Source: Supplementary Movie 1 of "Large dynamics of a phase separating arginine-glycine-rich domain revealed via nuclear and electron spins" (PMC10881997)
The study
The authors take a synthetic 36-residue arginine-glycine-rich segment (residues 389-424) of coilin, the scaffold protein of Cajal bodies, mix it with polyU RNA in a test tube so that it phase separates, and study the droplets by microscopy, NMR and EPR. No cells are present.

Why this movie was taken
It is part of the basic description of the droplets. The sample holds 0.4 mM unlabelled coilin peptide and 1 mg/mL polyU RNA in 50 mM sodium phosphate, pH 6.5, with 150 mM NaCl. Green is SYBR Gold, a dye that binds nucleic acid and so reports the RNA; the peptide itself is not seen. Single-panel confocal fluorescence movie, 40x water objective. The thin coloured circles are overlays from the TrackMate tracking plugin marking selected droplets; the meaning of each circle colour is not stated. The printed clock runs from 8.415 s to 26.831 s over 152 frames, about 0.12 s apart. Scale bar 1 µm.

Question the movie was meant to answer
How do individual droplets behave over time in solution, on their own and in relation to neighbouring droplets?

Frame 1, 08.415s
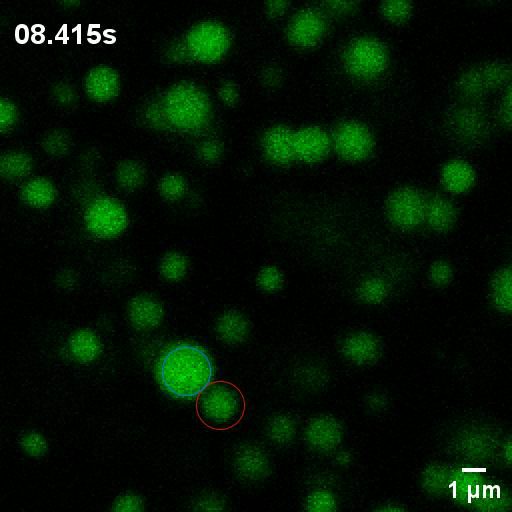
The coilin peptide and polyU RNA have already separated from the buffer into RNA-rich droplets, leaving the solution between them almost free of SYBR Gold signal. The peptide is unlabelled, but it should be concentrated with the RNA: its arginines carry positive charge and can pair with uridine phosphates and stack on the bases, while the glycines keep the chain flexible. Many weak, short-lived contacts of this kind normally give a liquid in which molecules keep exchanging partners. In cells, coilin scaffolds Cajal bodies; here, only the RG segment's own ability to condense RNA is tested.

The droplets are mostly round and about 1 to 2.5 µm across, as expected if surface tension shapes them. The dim, blurred ones probably lie above or below the focal plane, so their faintness need not mean less RNA. Several droplets sit side by side, including a row of three and the tracked pair, a larger droplet of about 2.3 µm beside a dimmer one of about 1.5 µm. The pair appears to be at or near contact but keeps two separate outlines, though a height difference could mimic touching. The movie can now test whether such neighbours drift apart, stick, or fuse and relax into one sphere, which would show liquid behaviour.

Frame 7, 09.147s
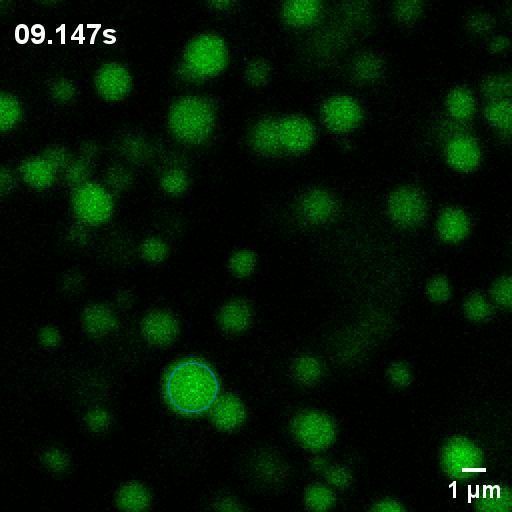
The droplets are wandering independently through the buffer, and none has clearly fused. Over 0.73 s many shift by about 0.5 to 1.2 µm in differing directions, which argues against one shared flow. Brownian motion in water predicts roughly 0.9 µm for a 1.5 µm sphere, so thermal jostling is enough to explain it.

Some neighbours separate: the outer member of the row of three moves off, and in a pair to its right the centres go from about 1.5 to 2.1 µm apart as the smaller droplet sharpens. Those two probably overlapped at different heights, so closeness in one optical plane does not prove adhesion. Another droplet emerges from blur nearby, more likely drifting into focus than newly condensing.

The tracked pair instead moves together, its centres still about 1.8 to 2 µm apart, and the smaller partner brightens, probably by rising or sinking into the same plane. Contact is now more plausible, but the two keep separate outlines, so their RNA-peptide phases have not visibly merged.

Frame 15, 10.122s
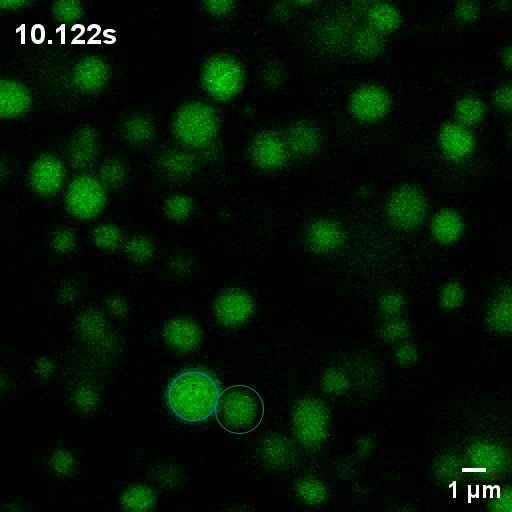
The droplets keep diffusing and meeting, but meeting still does not reliably lead to fusion. Within the tracked pair, the smaller droplet swings about 20° around its larger neighbour. Their centres dip to about 1.7 µm and then widen to about 1.9 µm, roughly the sum of their radii, as the smaller one dims. This weakens the case for firm adhesion: the droplets may be rolling over each other or only passing close by, with a thin buffer layer, and perhaps like surface charge, delaying coalescence.

An untracked central pair shows how misleading overlap can be. It looks like one elongated body at about 9.5 s, yet is two droplets again 0.1 s later, with centres ending about 1.5 µm apart. Fused liquid would not be expected to split, so they probably crossed at different heights.

The better fusion candidate lies to the right of the tracked pair, where two lobes have become one body about 2.1 by 1.5 µm. Only rounding into a stable sphere would distinguish fusion from another overlap.

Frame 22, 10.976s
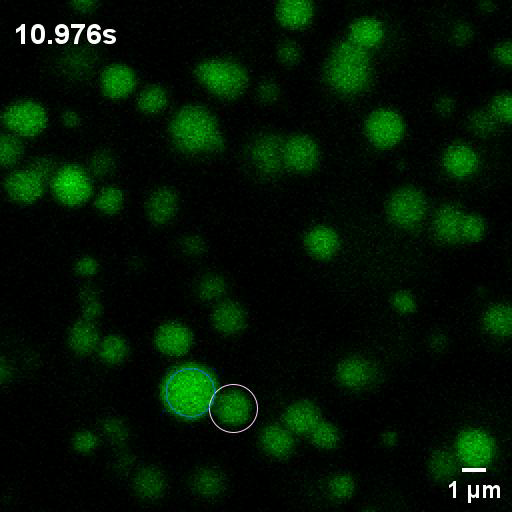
The droplets keep meeting without merging, and the best fusion candidate has failed. The elongated body to the right of the tracked pair resolves into two droplets within about 0.25 s, blurs into one outline again, then ends as two lobes with centres about 1.2 µm apart. Surface tension should pull fused liquid toward one sphere, so my earlier fusion reading was most likely overlap at different heights.

The tracked pair behaves differently: its centres stay about 1.8 to 2 µm apart throughout, near the sum of the radii. Independent Brownian motion over 0.85 s should usually change that spacing more, so weak adhesion or slowed drainage of the buffer between them regains support, though chance remains possible. Their RNA phases still show separate outlines.

Toward the top, one formerly round droplet becomes oval and another gains a shoulder as dimmer neighbours arrive. Both need to round up before they count as fusion.

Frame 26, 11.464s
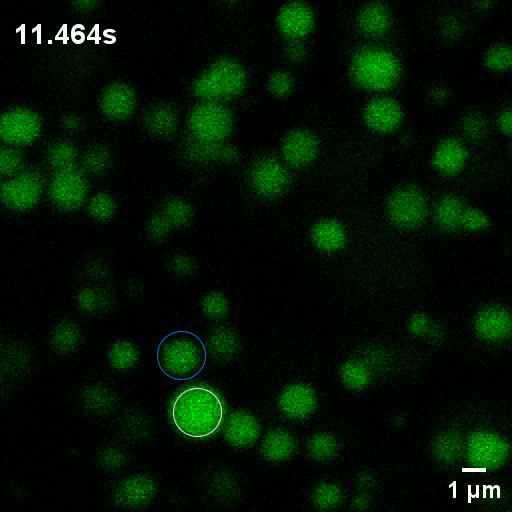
The tracked pair travels as a unit without merging: both droplets shift about 0.9 to 1 µm in nearly the same direction, keeping their centres about 1.9 to 2 µm apart and their common axis almost unturned. That is what weak adhesion would produce, but several nearby droplets also drift the same way, so local flow or hydrodynamic coupling through the buffer could explain part of it. Droplets farther off move differently or barely at all.

No droplet jumped or was replaced: TrackMate reassigned its circles, one from the large droplet to a neighbour already above it, the other from the small partner to the large droplet. Circle identity therefore cannot be used to follow fusion here.

The earlier fusion candidates fail again. The oval droplet near the top shows two lobes, the shouldered one separates from dim neighbours, and the right-hand body looks single briefly, then two-lobed. RNA-rich phases are still overlapping at different heights, or touching, without visibly coalescing.

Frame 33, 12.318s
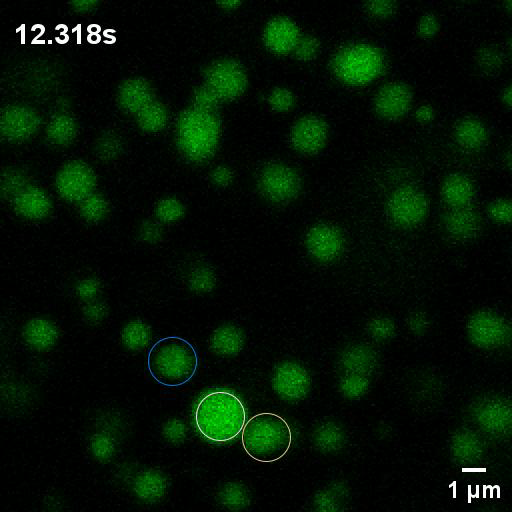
The tracked pair's smaller droplet meets an outer neighbour and the two briefly share one outline, but nothing yet shows that their RNA-peptide phases have fused. Their centres close from about 1.6 to 1.4 µm, with separate outlines at 11.83 s. By 12.07 s one body about 1.9 by 1.4 µm lies between them, and it is now rounder, about 1.6 to 1.7 µm across. Two droplets of about 1.3 to 1.4 µm would make a 1.7 µm sphere, so the volume fits fusion. Sliding over each other at different heights would look the same, and a single outline held for only 0.25 s cannot separate the two; similar bodies elsewhere have already come apart.

The large droplet still keeps its partner's centre about 1.9 to 2 µm away with its own outline, so this contact has lasted nearly 4 s without merging. That favours weak attraction between surfaces over a chance crossing. TrackMate's second circle was on a different droplet before it jumped here. Toward the top, two large droplets have come to about 2 µm apart and look joined through smaller ones, again without rounding.

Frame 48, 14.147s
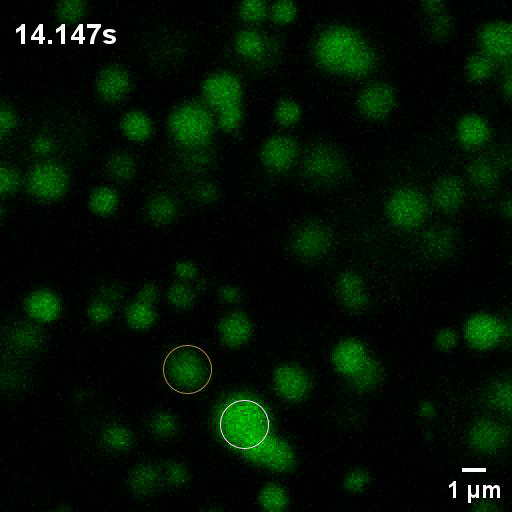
The large droplet now carries a short chain of two smaller ones without absorbing either, which fits weak adhesion between RNA-peptide surfaces. The rounded body beside it opens by 12.93 s into an inner lobe, probably the original partner, and an outer droplet about 1.2 µm farther out, so their shared outline was an overlap or a contact that did not mix the phases. The two could have swapped places while blurred together, so the partner's identity is likely, not certain.

From 12.93 to 13.54 s the chain swings about 25° around the large droplet, then travels with it as that droplet shifts by roughly 1.2 µm. Loose arginine-RNA bridging could hold such a chain, while charge or slow buffer drainage delays merging. The inner lobe's centre moves in from about 1.5 to 1.3 µm, less than the radii should allow in one plane. The partner is therefore probably sliding over or under the large droplet, and the shorter tail need not mean absorption.

Near the top, two larger droplets stay about 1.7 to 2.5 µm apart, mostly near 2.1 µm, as a two-lobed body. They do not round up, again fitting contact without rapid coalescence.

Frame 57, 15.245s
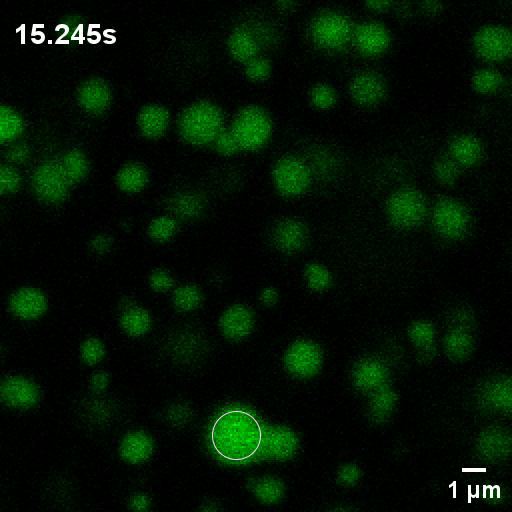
The large droplet keeps two small neighbours without visibly absorbing either. The one seen clearly at its edge is the outer member of the chain: it swings from the lower flank to the side, about 35° overall with some back-and-forth, at about 1.8 to 2 µm between centres.

The inner lobe, the likely original partner, almost vanishes as a separate shape by about 14.75 s. Extra SYBR Gold signal still sits inside the large droplet on that side, with the lobe's centre apparently only 0.9 to 1.2 µm away from about 14.5 to 15 s. Two spheres touching at a steep angle to the focal plane would look like this, so it has most likely slid over or under the large droplet. Absorption cannot be tested by size here: adding a 1.2 µm droplet would widen a 2.4 µm one by only about 4%.

Near the top, the two-lobed body resolves into separate droplets within about 0.4 s. They nevertheless stay 1.9 to 2.4 µm apart while one swings about 50° around the other, so they may have been touching throughout. A small satellite hangs about 1 to 1.3 µm from one of them. Another two-lobed pair, to the right of the large droplet, travels together by about 1 µm without rounding. The second tracked droplet fades, probably by leaving focus rather than dissolving.

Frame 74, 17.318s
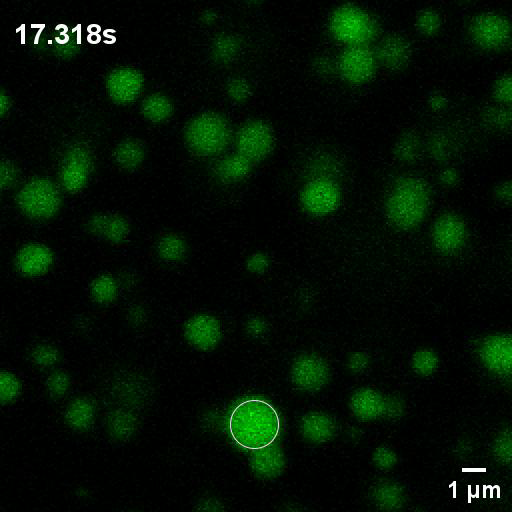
The large tracked droplet sheds the outer member of its chain, while its own partner most likely stays attached, partly hidden over or under it. The outer droplet's centre is about 2 µm away until 16.1 s, then about 2.4 µm from 16.22 s with buffer between, so any contact there was weak enough for thermal motion to break.

The inner partner follows a different course. Its lobe shows between the two until about 15.85 s and shrinks to a faint excess of RNA signal inside the large droplet's edge from 16.0 to 16.3 s. It emerges again on the same side from about 16.5 s, then moves out to the lower flank, 1.3 to 1.7 µm between centres. A new droplet rising into focus at that spot is possible, but an unbroken trace makes the same partner likelier. If so, this twin has held together for about 9 s, rolling around in three dimensions without its RNA phase merging. Loose arginine-RNA bridging would allow that.

Near the top left, two small droplets blur into one body at 16.59 s and are separate again at 16.95 s, another crossing rather than coalescence. The two larger droplets above them keep their own outlines about 1.9 to 2.4 µm apart for the full 2 s, a second candidate twin.

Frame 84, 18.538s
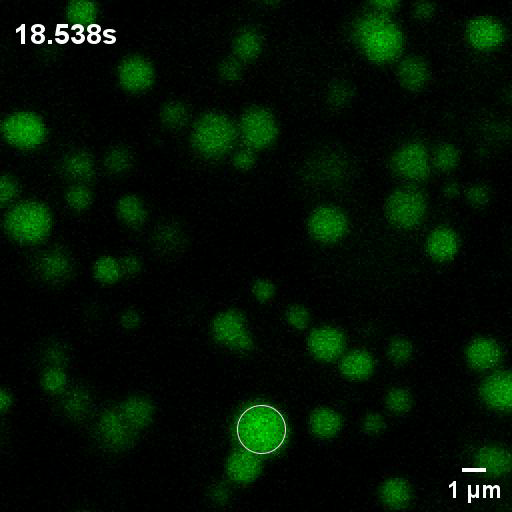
The droplets still show no confirmed fusion, and two long-lived twins make weak, mobile contact the best reading. The partner below the large tracked droplet swings about 45° around its lower side over 1.2 s, with centres about 1.4 to 1.8 µm apart. That is slightly under their summed radii, so they probably touch at an oblique angle to the focal plane.

The larger upper-left pair turns by about 30 to 40° while remaining 1.8 to 2 µm apart, and has stayed within about 2.5 µm since roughly 11.6 s, some 7 s. A small satellite moves around the gap between them, about 1.4 µm from one member. Probably the arginine-RNA contacts between surfaces are loose enough to slide, though hydrodynamic drag could also slow separation.

Toward the upper right, two droplets close to about 1.3 µm and then appear as one body about 2 µm across. Its uneven brightness, and a droplet at the edge above, make overlap as likely as coalescence. The central droplet gains a small shoulder, another untested candidate, whereas the right-hand body splits into two droplets, fitting overlap or reversible contact.

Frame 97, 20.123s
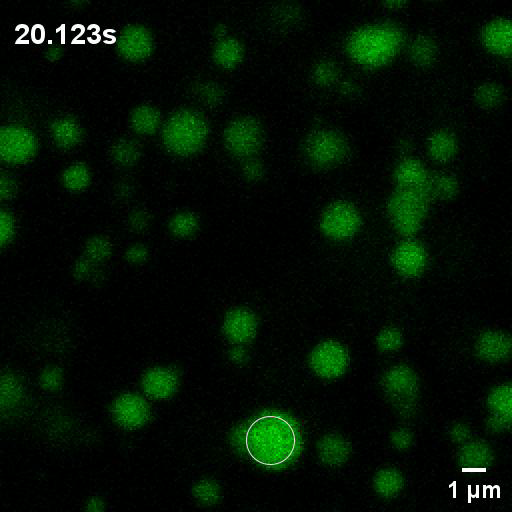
The droplets still meet and part without confirmed fusion, so any adhesion between their RNA-peptide phases is loose and reversible. The larger upper-left pair stays about 1.8 to 2 µm between centres until about 19.4 s, then opens to about 2.4 µm by 19.88 s with buffer between. Loose arginine-RNA bridging stretched or broken by thermal motion would fit, but so would slow diffusion of neighbours that never touched. The small satellite of its right-hand member stays about 1.4 µm away throughout.

The large tracked droplet's partner moves from its lower flank to its side, becoming a dim fringe by 20.12 s. It is probably sliding out of focus or behind; absorption remains possible.

To the right of that droplet, two others look like one oval body at 19.64 s but are separate 0.25 s later, another crossing or brief contact. The central droplet's shoulder vanishes by 19.39 s, yet a small neighbour lies below it again at the end, weakening fusion there. The upper-right body never settles into a sphere: it shows two lobes near 18.9 s and again near 19.9 s, between compact oval phases, so overlap or an unfused doublet is likelier than coalescence.

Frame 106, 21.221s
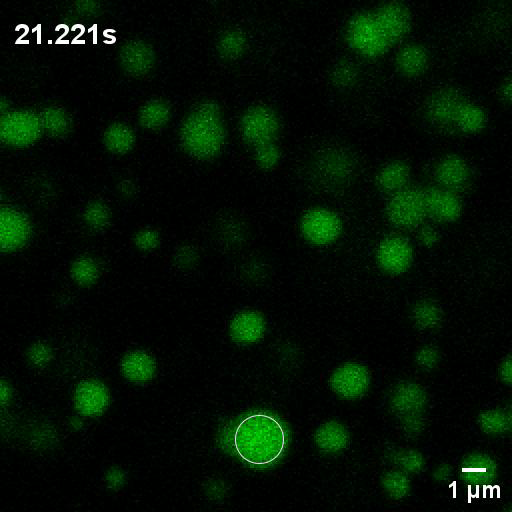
The droplets are still separating after contact or overlap, so any attraction between their RNA-peptide surfaces remains too weak to guarantee fusion. The lower-left pair opens from about 1.7 to 2.1 µm between centres, closes again, then reaches about 2.3 µm, a back-and-forth that fits thermal diffusion rather than a fixed bond.

The upper-right fusion candidate fails: its two droplets part to about 2 µm near 20.7 to 21.0 s, then close again to lobes about 1.1 µm apart. The right-hand cluster briefly blurs together and then resolves into separate droplets, and the central droplet's small neighbour drifts off and fades, probably out of focus.

One association lasts: a small droplet below an upper-central one stays about 1.2 to 1.4 µm away while that droplet moves about 0.8 µm. Its large neighbour to the left, the other member of the upper-left pair, shifts 0.8 µm in much the same direction, so the pair travels together at 2.2 to 2.5 µm, slightly apart. Weak attraction or hydrodynamic coupling could cause this. The large tracked droplet also keeps its dim fringe while moving about 0.6 µm, so absorption looks less likely. The left member of the upper pair gains a smaller lobe and looks elongated by 21.22 s. If it is fusing, it should soon round up.

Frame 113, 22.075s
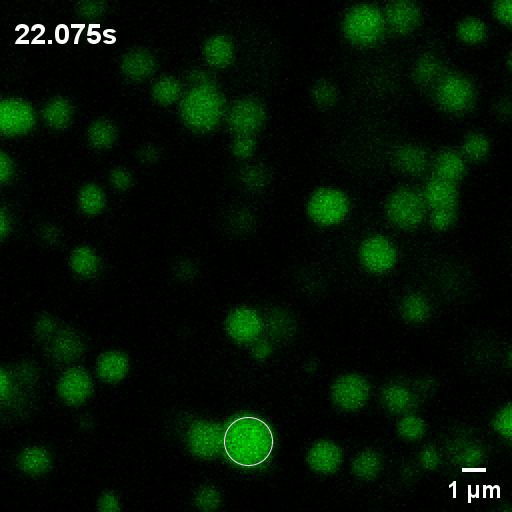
The droplets still touch or overlap without confirmed fusion, and the large tracked droplet again shows that an apparent loss need not be absorption. Its dim fringe sharpens from about 21.8 s into a separate droplet with centres about 1.8 µm apart, most likely the same partner returning to focus. Staying close while the large droplet moves 0.5 µm fits loose adhesion, though not uniquely.

The two larger upper-left droplets also close again, from about 2.4 to 1.9 µm, so their gap a second earlier did not end the association. This is what weak attraction would give, though chance return is possible. The small satellite below the right-hand one stays about 1.0 to 1.3 µm away. The elongated left member looks rounder by 21.3 to 21.8 s, as fusion would predict, but a dim lobe then reappears above it, making overlap more likely.

The upper-right fusion candidate fails again: its lobes open from about 1.2 to 1.6 µm or more and become two round droplets. A smaller droplet reaches the central one and stays about 1.2 to 1.35 µm away from 21.46 s on, some 0.6 s, too briefly to distinguish sticking from chance. If arginine-RNA contacts bridge these surfaces, they still do not visibly mix the RNA phases.

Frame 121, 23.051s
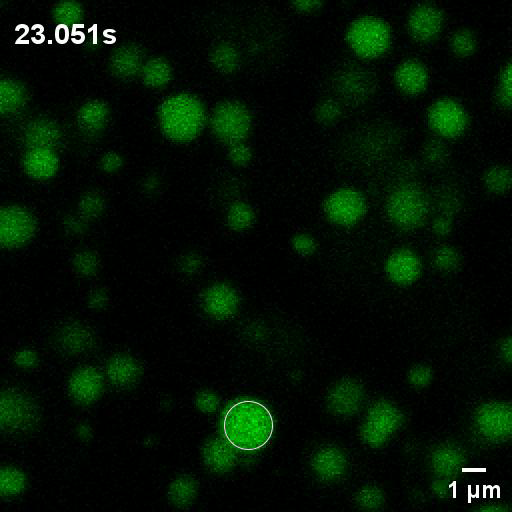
The droplets still make contacts that look mobile rather than fusing. In the large tracked droplet's pair, the partner swings about 45° from the side to the lower flank, while centre spacing only falls from about 1.8 to 1.65 µm. This again fits loose RNA-peptide contacts that let surfaces roll or slide, although oblique overlap remains possible.

To the right, two droplets about 1.4 µm apart look like one compact oval at 22.44 s, but the body lengthens again to about 2.2 by 1.4 µm, with two lobes at times. Its axis turns roughly 60°. Fused liquid should round up, not re-elongate, so this is more likely a doublet tumbling in and out of the plane, either stuck or arrested early in fusion.

The central droplet's small neighbour retreats from 1.2 to about 2 µm and fades, favouring chance contact, while the upper-central partner stays within about 1.4 µm. The upper-left droplet is round again without its lobe; loss of focus could explain this as well as absorption.

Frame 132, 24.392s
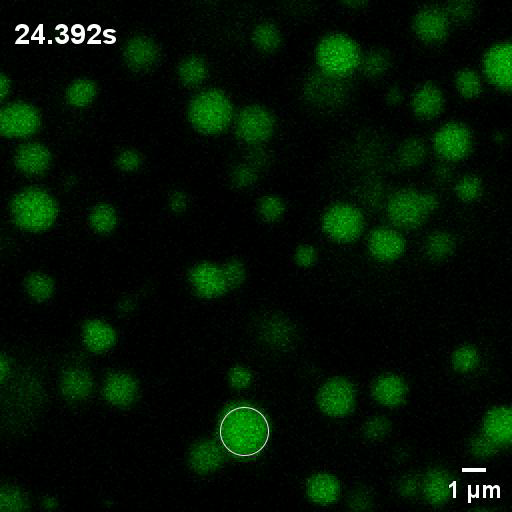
The droplets keep meeting and parting, and a pair near the left edge shows that a single merged outline can be reversed. Its centres are about 1 µm apart at 23.30 s, open to 1.7 µm with buffer between, close to about 1 µm at 23.78 s, then open to 1.7 µm again. Fused liquid would not split this way, so they most likely crossed at different heights.

The right-hand doublet also comes apart. It is elongated at 23.42 s and by 23.54 s is a bright droplet with a dimmer one about 1.7 µm away, which then drift on separately. Its tumbling phase was therefore overlap or a reversible contact, not fusion arrested partway.

Two twins persist against this background. The large tracked droplet keeps its lower partner, at about 1.7 to 1.95 µm, while the larger upper-left pair moves about 1 µm in the same direction at 1.9 to 2.3 µm spacing. Loose RNA-peptide adhesion would explain both, with drag from shared buffer flow helping. The upper-central droplet's small satellite now seems to slip away, from about 1.4 to 2.2 µm, though its identity is uncertain. The central droplet gains a dim shoulder in the last 0.25 s, too recent to judge.

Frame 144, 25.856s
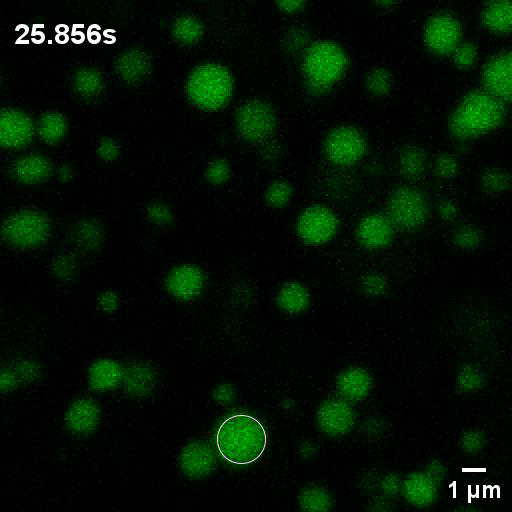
The droplets can apparently touch in the same plane and still part, which makes slow or hindered fusion more likely than overlap alone. Right of centre, two similarly bright, sharp droplets close from about 2 to 1.5 µm between centres, near the sum of their radii, stay close for roughly 0.7 s, then separate to about 2.5 µm. Any arginine-RNA bridging there was too weak to hold them. The tracked droplet's lower partner stays at about 1.9 to 2 µm, still compatible with loose adhesion. The larger upper-left pair holds near 1.9 to 2.1 µm for most of the interval, then begins to open, to about 2.4 µm at the end.

Toward the upper right, a new fusion candidate forms: two droplets close from about 2 to 1 µm by 25.5 s, show two lobes about 1.4 µm apart at 25.73 s, and end as one oval, roughly 2.4 by 1.7 µm. The smaller one was dimmer and the lobes reopened once, so overlap at different heights remains likely until the body rounds. The central droplet's shoulder disappears, reappears as a separate dim droplet, then fades, arguing against absorption. Nearby, a broad blur sharpens into a bright droplet, most likely by diffusing into focus rather than newly condensing.

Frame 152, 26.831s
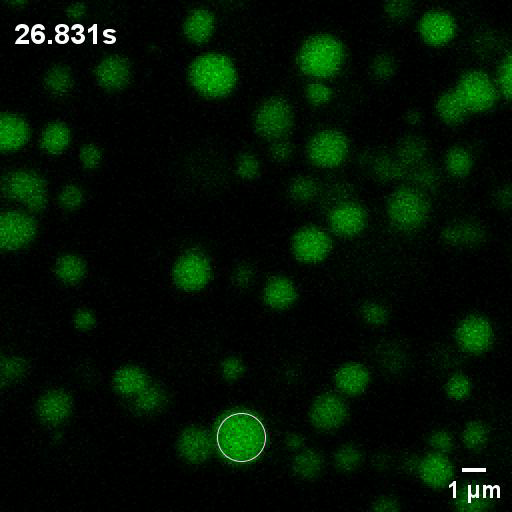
The droplets end the movie still diffusing and meeting without a confirmed fusion. The longest-lived twin holds: the tracked droplet's partner turns roughly 15 to 20° around it at a steady 2 µm or so, still with separate outlines. The second twin does not: the larger upper-left pair, together since about 11.6 s, opens from about 2.4 to 3 µm with buffer between. Two droplets that stay near each other for some 14 s and then part never merged, so their contact was loose and reversible.

The upper-right candidate fails too. Its oval briefly lines up with the droplet at the edge as a chain, pulls clear of it by about 26.47 s, then shows two lobes about 1.2 µm apart instead of rounding. The bulge below the large upper-central droplet likewise emerges as a small separate sphere about 1.5 µm away, so it had not been absorbed. The two sharp droplets right of centre, which had parted, close again from about 2.5 to 1.9 µm with separate outlines, as chance re-encounter predicts.

The round RNA-rich droplets fit a liquid, but these encounters do not prove it. Probably surface charge or slow buffer drainage hinders merging, while many brief contacts are simply overlaps in depth.

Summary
The coilin RG peptide and polyU RNA had already phase separated when the movie began. RNA was concentrated in droplets of about 1 to 2.5 µm, with little SYBR Gold signal between them. Arginine-phosphate attraction and arginine-base stacking, known from related systems, probably hold the phase together. Surface tension would account for the round shapes.

From 8.4 to 26.8 s most droplets wandered by Brownian motion, meeting, overlapping and parting, but a few formed persistent twins. The large tracked droplet had a partner at its surface from the first frame to the last, most likely the same one throughout. It gained an outer droplet at about 12 s, making a chain, and lost only that one at about 16.2 s. The partner slid over or under it, then rolled around its lower side. Two larger droplets at the upper left stayed within about 2.5 µm from 11.6 to 25.6 s, then parted. Repeated fusion candidates failed: the body beside the large droplet reopened by 12.93 s, and the upper-right bodies by 20.7 s and 26.8 s.

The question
Individual droplets diffuse, move in and out of focus and keep their round form. Most encounters are brief, and many are overlaps in depth. Some neighbours instead pair for many seconds, turning around each other and moving together while keeping separate outlines; compare 8.4, 11.5, 18.5, 22.1 and 26.8 s. Two freely diffusing spheres starting in contact would almost never remain within 2.3 µm for 18 s (none of 20,000 simulated pairs, and about 0.2% if their relative diffusion were four times slower). Loose attraction is therefore likely, though drag near the glass could add to it.

I saw no confirmed fusion, but cannot exclude it. A single plane hides height differences, and absorbing a 1.2 µm droplet would widen the large one by only about 4%. The loss of one TrackMate circle is not evidence of fusion because circles were reassigned. In the paper's second movie, touching droplets likewise kept separate outlines. Liquid behaviour is plausible but not proven.

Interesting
1. The large droplet's twin is held yet does not merge for about 18 s, with centres up to about 2 µm apart. Sliding arginine-RNA contacts with charge or slow drainage delaying fusion could explain it. So could slowly exchanging contacts, which arrest merging in simulations of sticker-spacer polymers (PMC11788481). I am fairly confident of the pairing, less so of one identity: the partner could have swapped with the outer droplet near 12 s, and only a faint excess marks it at 16.0 to 16.3 s. Fast 3D imaging, optical tweezers and varied salt or peptide-to-RNA ratio would test this.

2. The upper-left twin closes, opens to about 2.4 µm, closes again and finally parts, and a small satellite stays about 1.0 to 1.4 µm from one member for at least 5 s (18.4 to 23.7 s). Their steps are correlated (about 0.4 to 0.5), while each is nearly uncorrelated with the large droplet over short steps. This suggests a weak, reversible contact, but hydrodynamic coupling alone could correlate neighbours. Tracking pairs against distance would separate the two.

3. One droplet, right of centre and about 1.6 µm wide, stays fixed to within about 0.02 µm in all 152 frames, although free diffusion predicts roughly 4 µm of travel. It is probably stuck to the glass, which also rules out stage drift. The large tracked droplet moves only about 0.8 µm net after 17.3 s, with a diffusion coefficient near 0.09 µm²/s, about half that expected in bulk water. Both suggest the focal plane lies close to the glass. Z-stacks and differently coated coverslips would test this.

